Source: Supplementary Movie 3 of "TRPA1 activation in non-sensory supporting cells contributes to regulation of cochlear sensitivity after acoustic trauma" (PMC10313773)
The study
The authors apply chemicals that open the ion channel TRPA1 to the cochlear epithelium of wild-type and Trpa1-deficient mice, record calcium, currents and tissue shape, and test hearing after noise.

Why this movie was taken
It is part of the bright-field imaging of explants given 4-HNE, a lipid peroxidation product that activates TRPA1. The explant is wild-type, from a young postnatal mouse (the figure legend gives P3-P4), at room temperature. 200 µM 4-HNE is puffed from a pipette; according to the legend, white arrows mark the position, direction and duration of the puff. The focal plane is at the level of the outer hair cell nuclei and pillar cell shafts. No fluorescent marker is shown. Left: original bright-field (DIC) image. Right: difference between frames 10 s apart; average gray means no movement, darker or brighter pixels mean movement. The right panel is blank at the very start. Playback is 100 times accelerated; frame interval and scale are not given.

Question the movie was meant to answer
Does the tissue move before, during or after the puff, and if so, where and when?

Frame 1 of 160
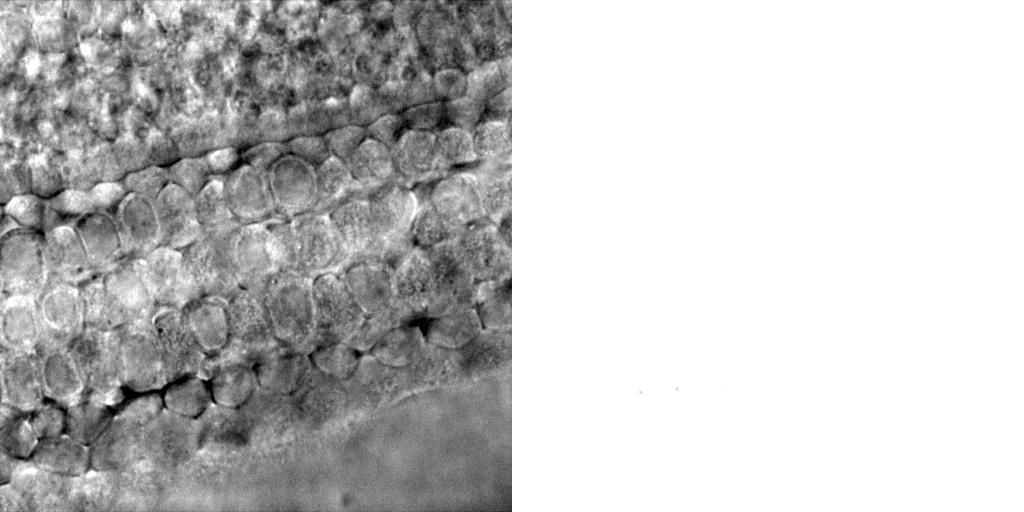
This is the auditory epithelium of a neonatal mouse, in which sensory hair cells are held in a scaffold of supporting cells. Outer hair cells amplify sound-induced vibration. Deiters' cells cradle them from below, pillar cells separate them from the inner hair cells, Hensen's cells border them laterally, and the columnar cells of Kölliker's organ lie medially. Pillar and Deiters' cells carry bundles of microtubules and actin, so a change in their shape could shift the hair cells they hold.

At P3-P4 the organ is still immature and hearing has not begun. 4-HNE, which forms when oxidative damage attacks membrane lipids, as after loud noise, will open TRPA1. The channel admits calcium, and the test is whether that entry makes the tissue move.

For now the epithelium looks intact and no puff is marked. Rounded cell bodies with smooth outlines, probably outer hair cells with Deiters' cell parts among them, lie in oblique rows. The narrow file along their medial side is probably pillar cells, with the granular tissue beyond it likely Kölliker's organ; larger cells toward the free edge are probably Hensen's cells. Movement cannot be judged yet, since the blank difference panel has no earlier frame to compare.

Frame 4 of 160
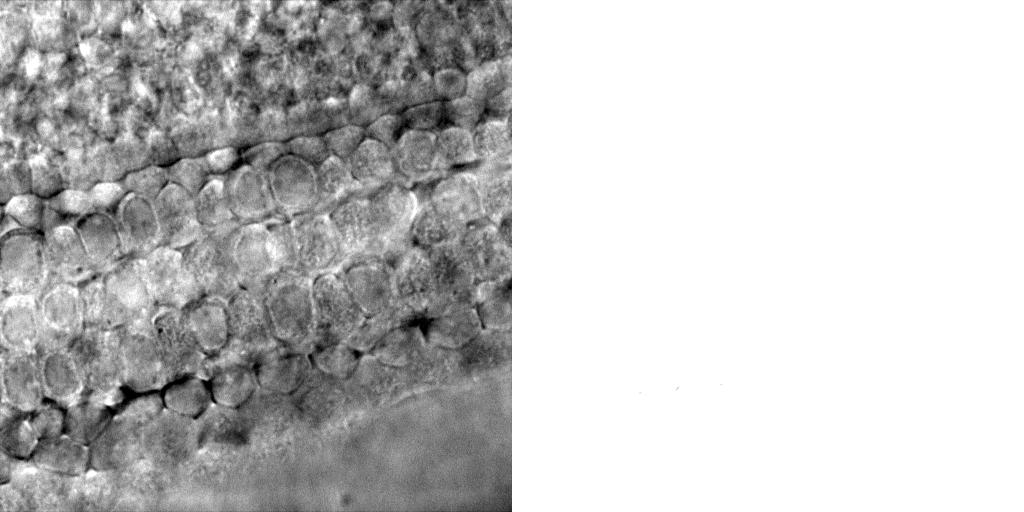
The epithelium is at rest, with no puff marked yet. Outer hair cells, the Deiters' cell parts between them and the pillar cell file keep their outlines and neighbours, and the gaps bordering the Hensen's cells neither open nor close. Small differences in edge sharpness are no larger than the flicker between neighbouring frames, so they probably reflect slight focus changes rather than cell movement.

This stillness is a useful baseline, though a very short one. In other neonatal cochleae, Kölliker's organ cells spontaneously release ATP, which drives calcium waves and chloride and water efflux, so that groups of cells shrink and the spaces between them widen. Nothing like that appears on the medial side here, but such events are intermittent, so their absence over so brief a stretch does not mean the tissue is silent. The difference panel is still blank and cannot yet help.

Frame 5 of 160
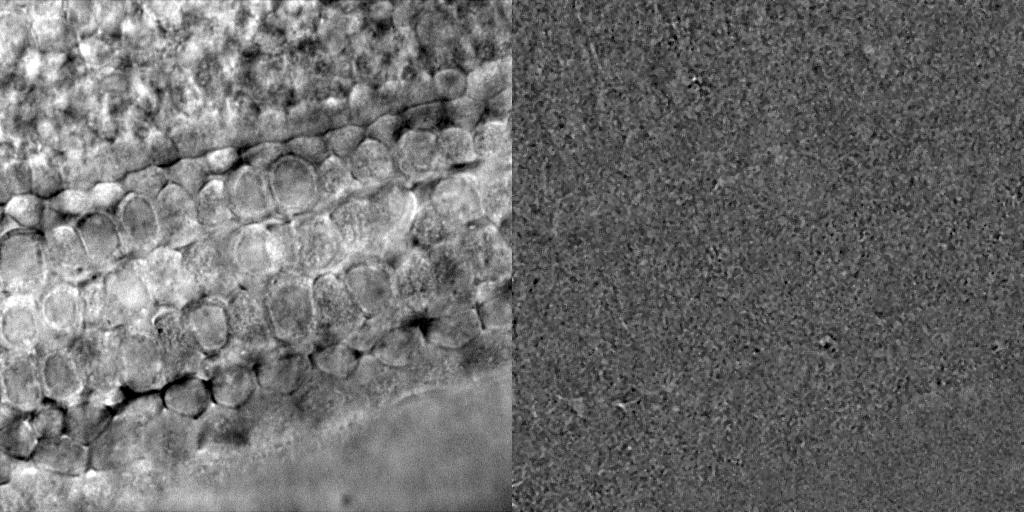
The epithelium is still at rest, and the difference panel, now working, gives the first direct test of this. Across Kölliker's organ, the pillar cell file, the outer hair cell and Deiters' cell rows and the Hensen's cell region it is almost uniformly gray, so no group of cells has shifted, swollen or shrunk over the preceding 10 s. A coordinated contraction or a volume change should instead leave paired bright and dark edges along many neighbouring cell borders.

The few isolated specks lie in Kölliker's organ, among the outermost hair cells and Deiters' cells, and beside the gaps bordering the Hensen's cells. Each is much smaller than a cell, and the outlines around them hold still, so they could be jiggling organelles or loose particles rather than cell shape change.

No puff is marked, so this is the unstimulated baseline for judging 4-HNE. It covers only a brief stretch, and cannot exclude intermittent spontaneous movement.

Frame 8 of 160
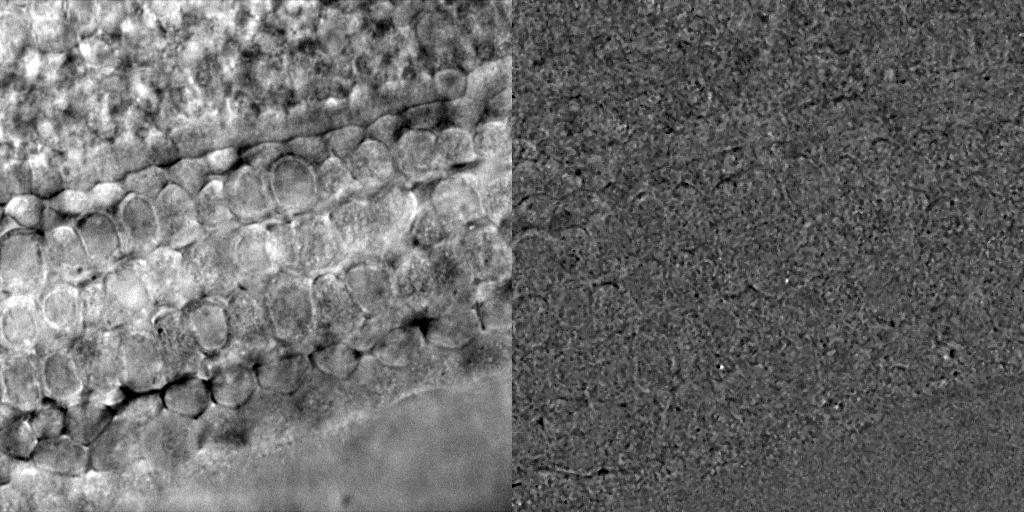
The epithelium makes a very slight shift before any puff is marked, then begins to settle. Kölliker's organ, the pillar cell file and first-row outer hair cells move a little laterally, by less than one percent of a hair cell's width in 10 s, while the outer rows barely move. Faint crescents trace these faces, grow stronger at first and weaken by now. The cells keep their shapes and neighbours, and the gaps near the Hensen's cells stay the same.

Cells of several types move the same way, which fits the sheet being carried passively, by explant relaxation or by stage or focus drift. A pull from shrinking Kölliker's organ cells is unlikely, because the rows move away from that side and no focus of contraction appears there. Edges along many cell borders can come from drift as well as from contraction, so they prove neither alone. This gives a small baseline wobble that any response to 4-HNE must exceed.

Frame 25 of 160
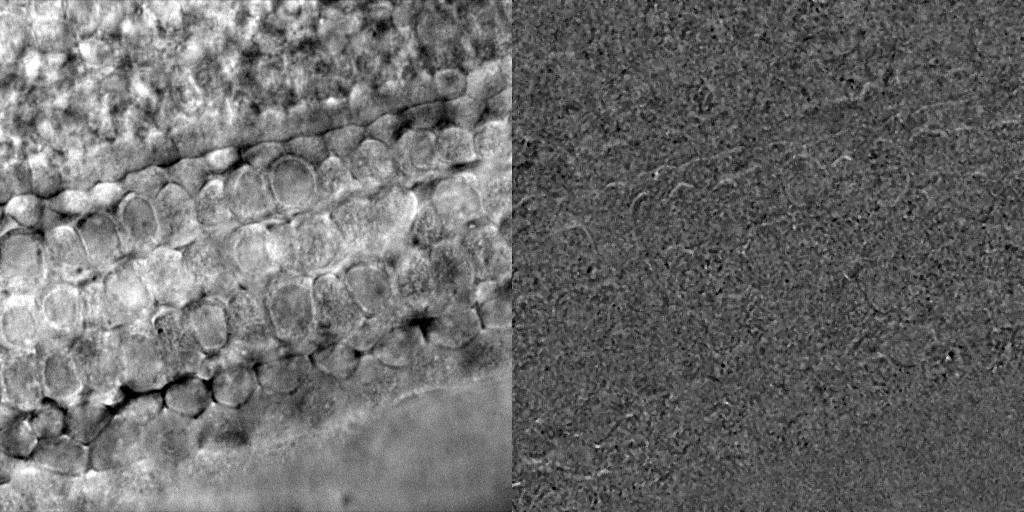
The epithelium settles back to rest, stays quiet for most of this interval, then makes a second faint shift near its end, still with no puff marked. The earlier edges are gone by frame 11, and the difference panel stays almost uniformly gray through frame 19. From about frame 21 all parts of the sheet, from Kölliker's organ to the Hensen's cells, move medially together, clearest by frame 25 at the pillar cell file and the medial faces of first-row outer hair cells.

This is opposite to the shift at frame 8, and every row moves by a similar amount, about one percent of a hair cell's width in all. A small reversible sway of the whole sheet, from drift or explant relaxation, explains this better than contraction or swelling of particular cells, which should change the distances between rows. Cells keep their outlines and neighbours, the Hensen's cell gaps do not widen, and no shrinking focus appears in Kölliker's organ. The baseline is therefore quiet but not motionless.

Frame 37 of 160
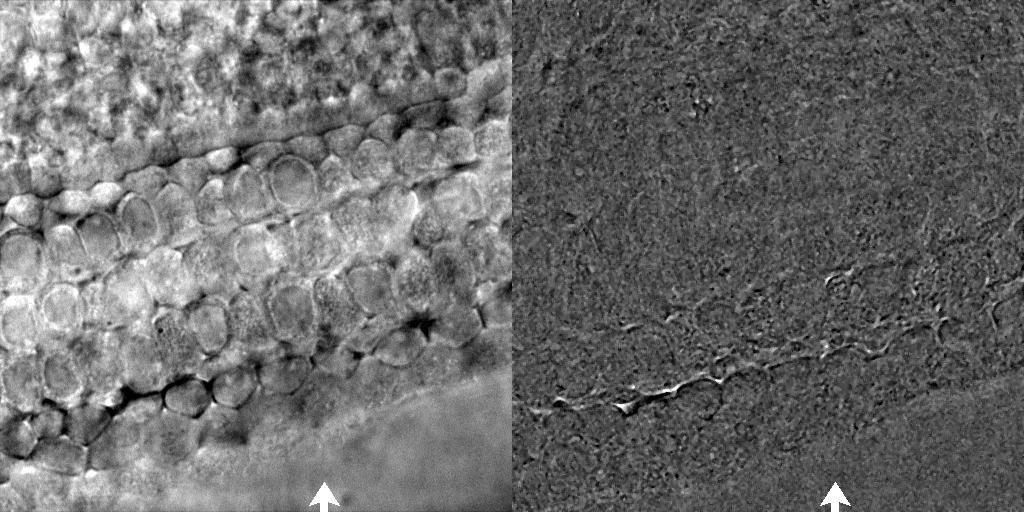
The two sides of the epithelium begin to spread apart once 4-HNE is applied. The sway has died down when the arrow appears at frame 31. Within a frame or two the outermost outer hair cells, their Deiters' cells and the Hensen's cell border start moving laterally, toward the pipette, by about 1.5 percent of a hair cell's width per 10 s at frame 37. Kölliker's organ creeps the opposite way at roughly half that speed, and first-row outer hair cells between them stay almost still.

Opposite movements rule out simple sheet drift. The puff is aimed medially, so a direct push by the flow would have driven the outer cells the other way. Flow pressing down on the tissue or tilting it could still splay the rows, and the abrupt start suits such a mechanical cause. The apparent strengthening through frame 36 does not show a slow response, because a steady movement takes a full 10 s to fill each comparison. TRPA1-driven shrinkage or shape change of Hensen's cells, pulling the rows laterally, remains possible but would have to act very fast.

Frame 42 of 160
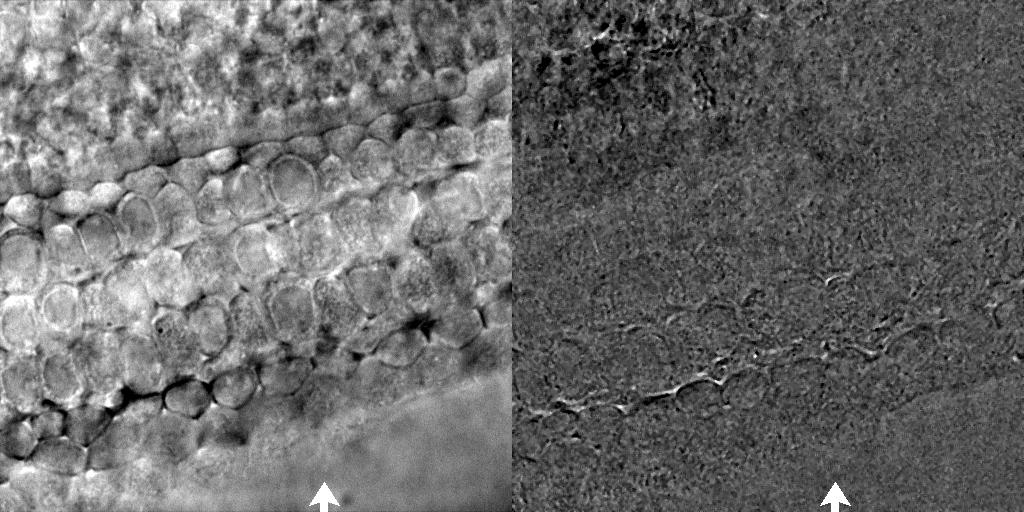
Kölliker's organ cells now change abruptly, far from the pipette, while 4-HNE is still being applied. After the slow medial creep, a dark patch appears at the far medial side at frame 41, about 25 s into the puff. By frame 42 it covers a broad stretch along the organ, edged with bright streaks and fading toward the pillar cell file. Many cells changing together there fits spontaneous volume loss known from other neonatal cochleae, in which chloride leaves through TMEM16A, cells shrink and light scattering changes (PMC8871368). Whether 4-HNE triggered it, directly or through signals passed between supporting cells, or it is a spontaneous event coinciding with the puff cannot be told yet.

The pillar cells and first-row outer hair cells between stay nearly still, so this is not one push crossing the sheet. At the Hensen's cell boundary and in the outer rows, lateral movement continues at a slightly lower speed. Its persistence in successive 10 s comparisons shows slow creep toward the pipette rather than a single jolt.

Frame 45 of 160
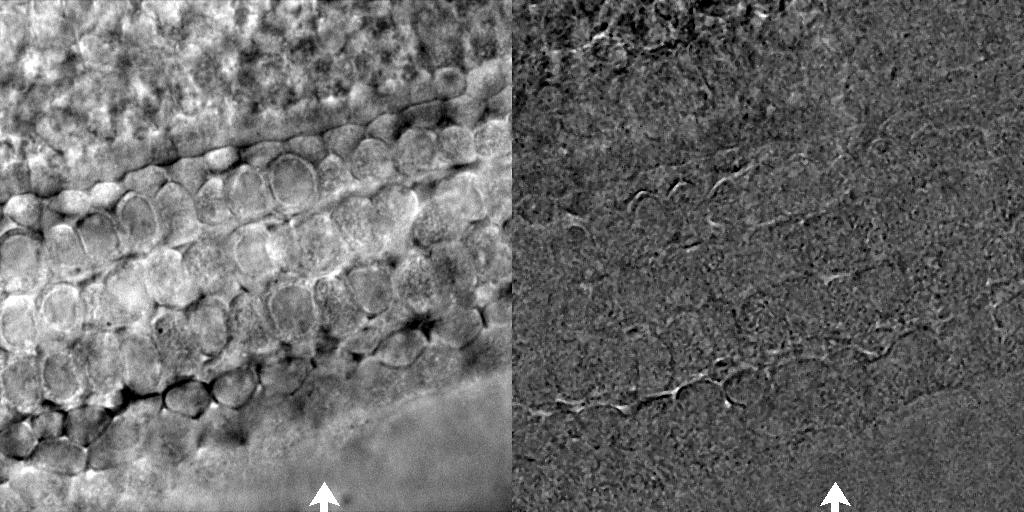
The medial movement now reaches the pillar cell file and first-row outer hair cells. Faint crescents appear on the medial faces of several first-row cells at frame 43, about 5 s after the patch in Kölliker's organ, and sharpen through 45, with weaker edges on pillar cell borders and at the second row. These cells move medially, toward the patch. In Kölliker's organ, the diffuse darkening shrinks back toward the far medial side while bright and dark streaks there strengthen, so cells are still changing shape or position.

This order, direction and closeness to the patch fit shrinking Kölliker's organ cells tugging passively on their neighbours. Pillar or Deiters' cells responding to 4-HNE or a spreading calcium signal could look the same.

The pull probably reaches farther than the first row. The outer rows and Hensen's cell border are still creeping laterally, but they slow at the same time, as expected if a medial pull is added to that creep. The two sides therefore differ in cause but are mechanically linked, and the cells keep their neighbours.

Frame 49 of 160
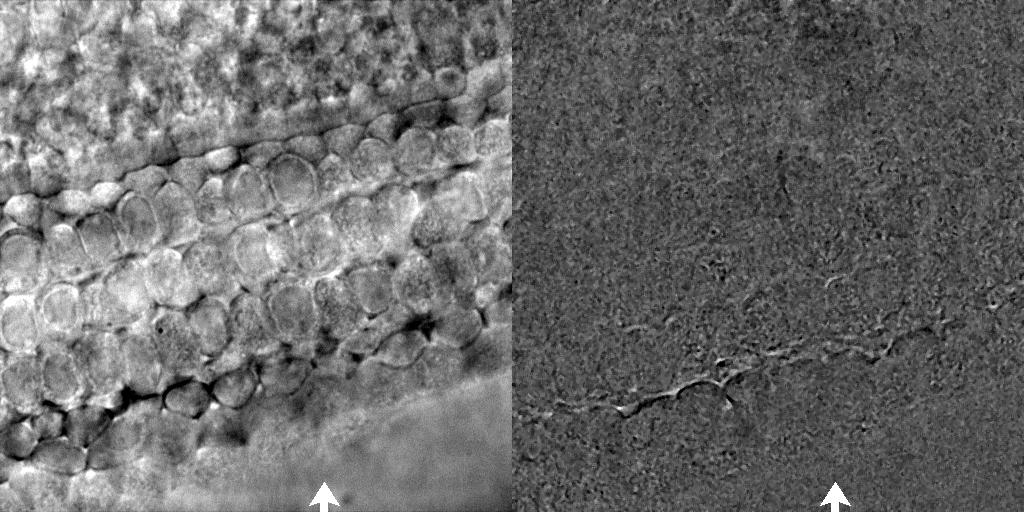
The medial movement has run its course, while the cells bordering the Hensen's cells keep moving laterally under continued 4-HNE. In Kölliker's organ the streaks largely fade by frame 46. First-row outer hair cells and the pillar cell file keep shifting medially through 47, slow at 48 and are barely moving by 49. Starting and stopping after Kölliker's organ fits neighbours dragged passively with a lag, though a calcium signal spreading laterally could also do this. No reversed movement follows, so the cells have stopped in a new position rather than recoiled. Kölliker's organ also stays darker than before, so its cells have recovered little yet. A faint dark patch far medially at 49 is too weak to call a new event.

The lateral boundary slows least around 46 and speeds up slightly by 49 as the medial episode ends, which supports a separate movement briefly opposed by a medial pull. It still runs toward the pipette, against the puff. Shrinkage or shape change in Hensen's or Deiters' cells could draw the rows that way, but so could tissue slowly splaying under pressure from the flow.

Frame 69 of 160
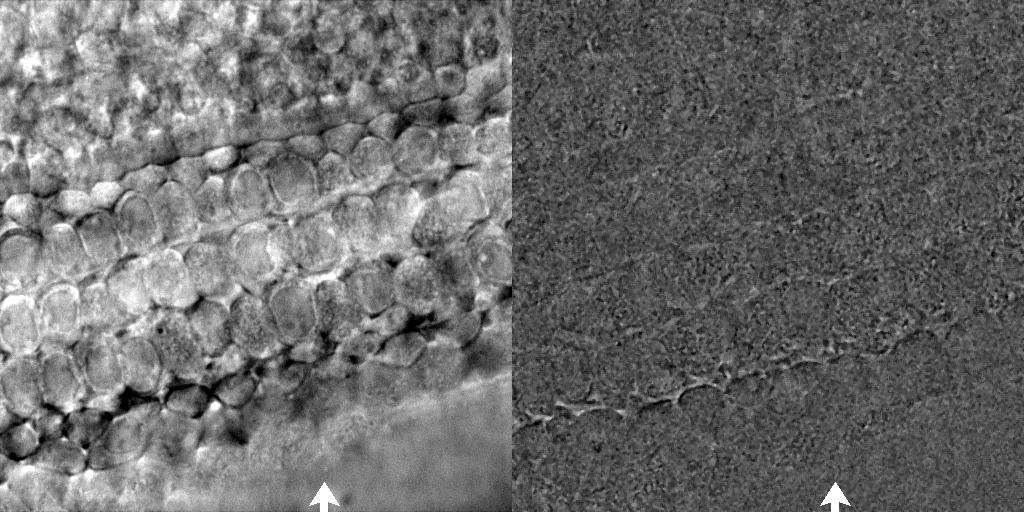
Under continued 4-HNE, the outer rows and the cells bordering the Hensen's cells keep creeping toward the pipette, while Kölliker's organ changes once more, briefly and more weakly. The faint far-medial patch at frame 49 now looks like the start of that second episode. It lies along a different stretch of the organ from the first, with faint edges on pillar cells and first-row outer hair cells at 52, and is gone by 56. Brief events at shifting sites fit intermittent shrinkage of Kölliker's organ cells, which is spontaneous in other neonatal cochleae (PMC8871368), so it need not be a direct response to 4-HNE.

The lateral creep persists through 69 but slows to about half from about 60. The third outer hair cell row has by then moved about 6 percent of a hair cell's width laterally, while Hensen's cells nearer the free edge have moved little. Accordingly, several rounded profiles along the boundary look flatter than at 49, and a star-shaped gap beside the outermost cells has narrowed, although focus has also changed. The border cells are therefore probably squeezed, not just carried along. Shape change in Deiters' or Hensen's cells could do this, but so could slow splaying under the flow's pressure.

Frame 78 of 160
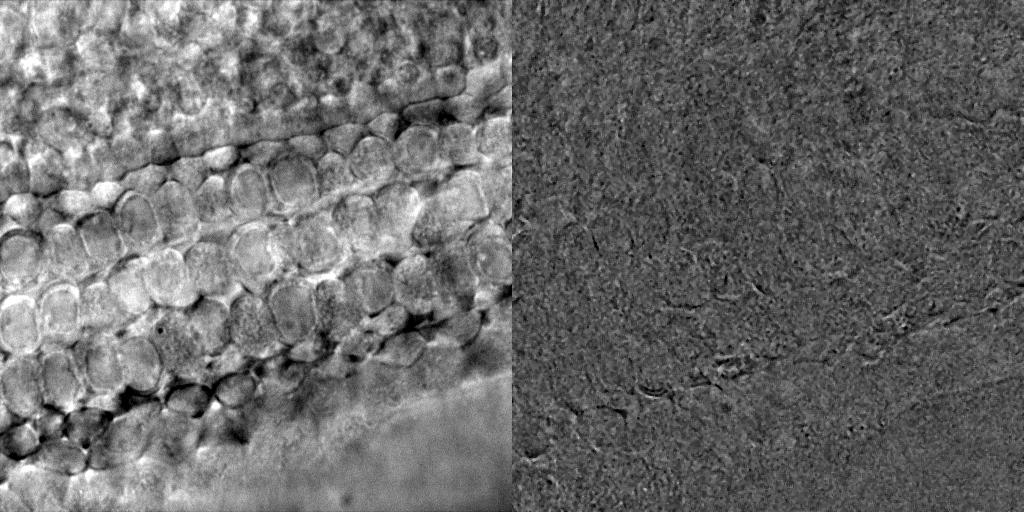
The cells bordering the Hensen's cells stop creeping as soon as the 4-HNE puff ends, then start to shift back. The arrow is gone by frame 71. The boundary's bright edge weakens at 72 and has nearly vanished by 73, only because each comparison still reaches 10 s back into the puff. From 75 many edges there are dark instead, as the outer rows and this border move medially. Kölliker's organ reverses at the same moment and slides back laterally.

The whole splay thus starts and stops with the puff. 4-HNE modifies TRPA1 covalently, so channel activity could outlast the puff. The prompt reversal on both sides therefore favours release of tissue that the flow had pressed down or tilted, although supporting cells recovering their volume could contribute.

The new movement is broader than the old band. By 77 and 78, thin edges also outline cells in the outer hair cell and Deiters' cell rows and, faintly, the first row and pillar file. Elastic rebound of the sheet could do this, as could a delayed response in supporting cells. Kölliker's organ shows no clear new shrinking focus, and the cells keep their neighbours.

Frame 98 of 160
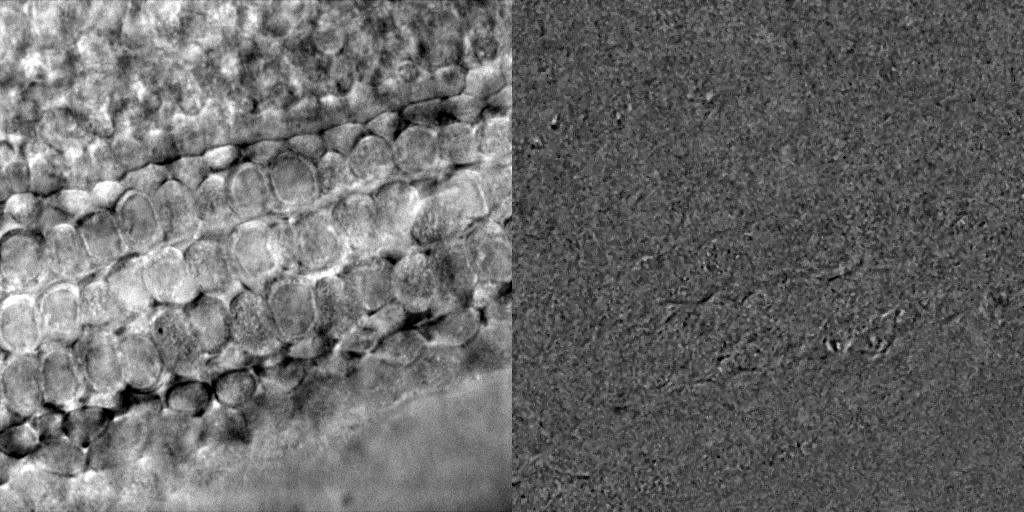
The epithelium makes its broadest movement so far well after the 4-HNE puff has ended. At frame 79 a third dark patch appears in Kölliker's organ, and by 81 it extends to the pillar cell border. From 80 the slow return of the outer rows speeds up, roughly doubling by 84, and pillar cells and all outer hair cell rows with their Deiters' cells move medially together. The patch has gone by 85. At 88 the medial side is nearly still, while the outer rows and the Hensen's cell border keep shifting, slowing to a weak creep by 98.

Elastic rebound should be fastest when the flow stops, so this late acceleration needs another cause. It follows the patch within a frame or so, so the two are probably linked. Yet the outer rows move at least as fast as the pillar cells nearest the patch, and Kölliker's organ itself hardly moves, so a simple pull that weakens with distance fits poorly. Pillar and Deiters' cells shortening after a calcium rise, through TRPA1 or a signal shared with Kölliker's organ, would fit better. The similar shift of many rows could also include focus drift. Cells keep their neighbours, and no clear recoil follows.

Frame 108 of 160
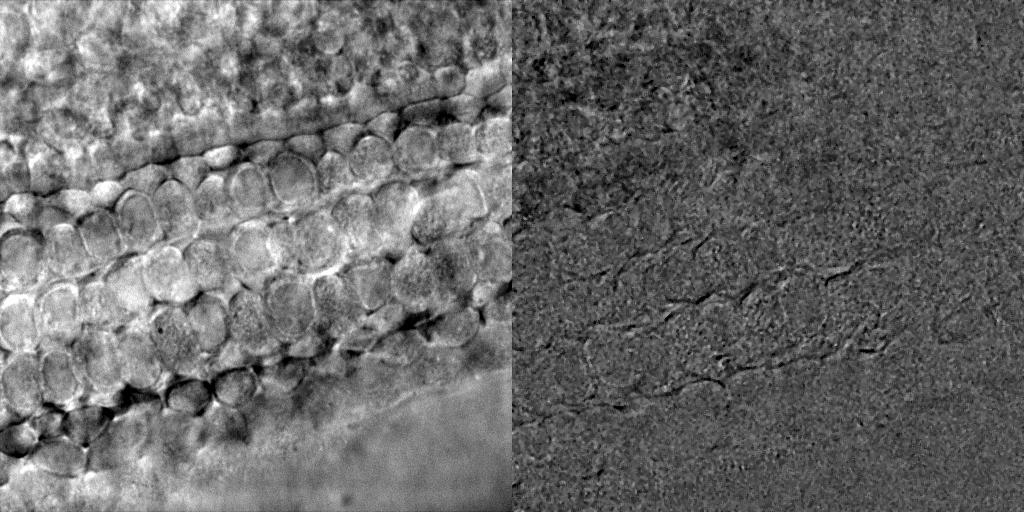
Kölliker's organ starts a fourth episode, while slow medial creep continues in the outer hair cell and Deiters' cell rows and at the Hensen's cell border. That creep runs steadily through 105 with the medial side quiet, which points to a slow process independent of Kölliker's organ, such as supporting cells still changing shape after TRPA1 opening, or passive tissue relaxation.

At 106 a dark patch appears at one end of the visible Kölliker's organ. By 108 it has spread about four or five hair cell widths along the organ, and toward the pillar cell file. In other neonatal cochleae volume changes also travel along this axis as waves (PMC8871368). Edges have sharpened in every row at 108, but the second and third outer hair cell rows speed up more than the first row and pillar cells. A passive pull from the medial side should do the reverse, so a signal spreading to the outer supporting cells is a likelier link than tugging alone.

Recurrence about every 70 s recently is close to the spontaneous rate of about one per minute in such cochleae, though lasting TRPA1 activity could promote it. A baseline of about 75 s without one cannot decide. Cells keep their neighbours.

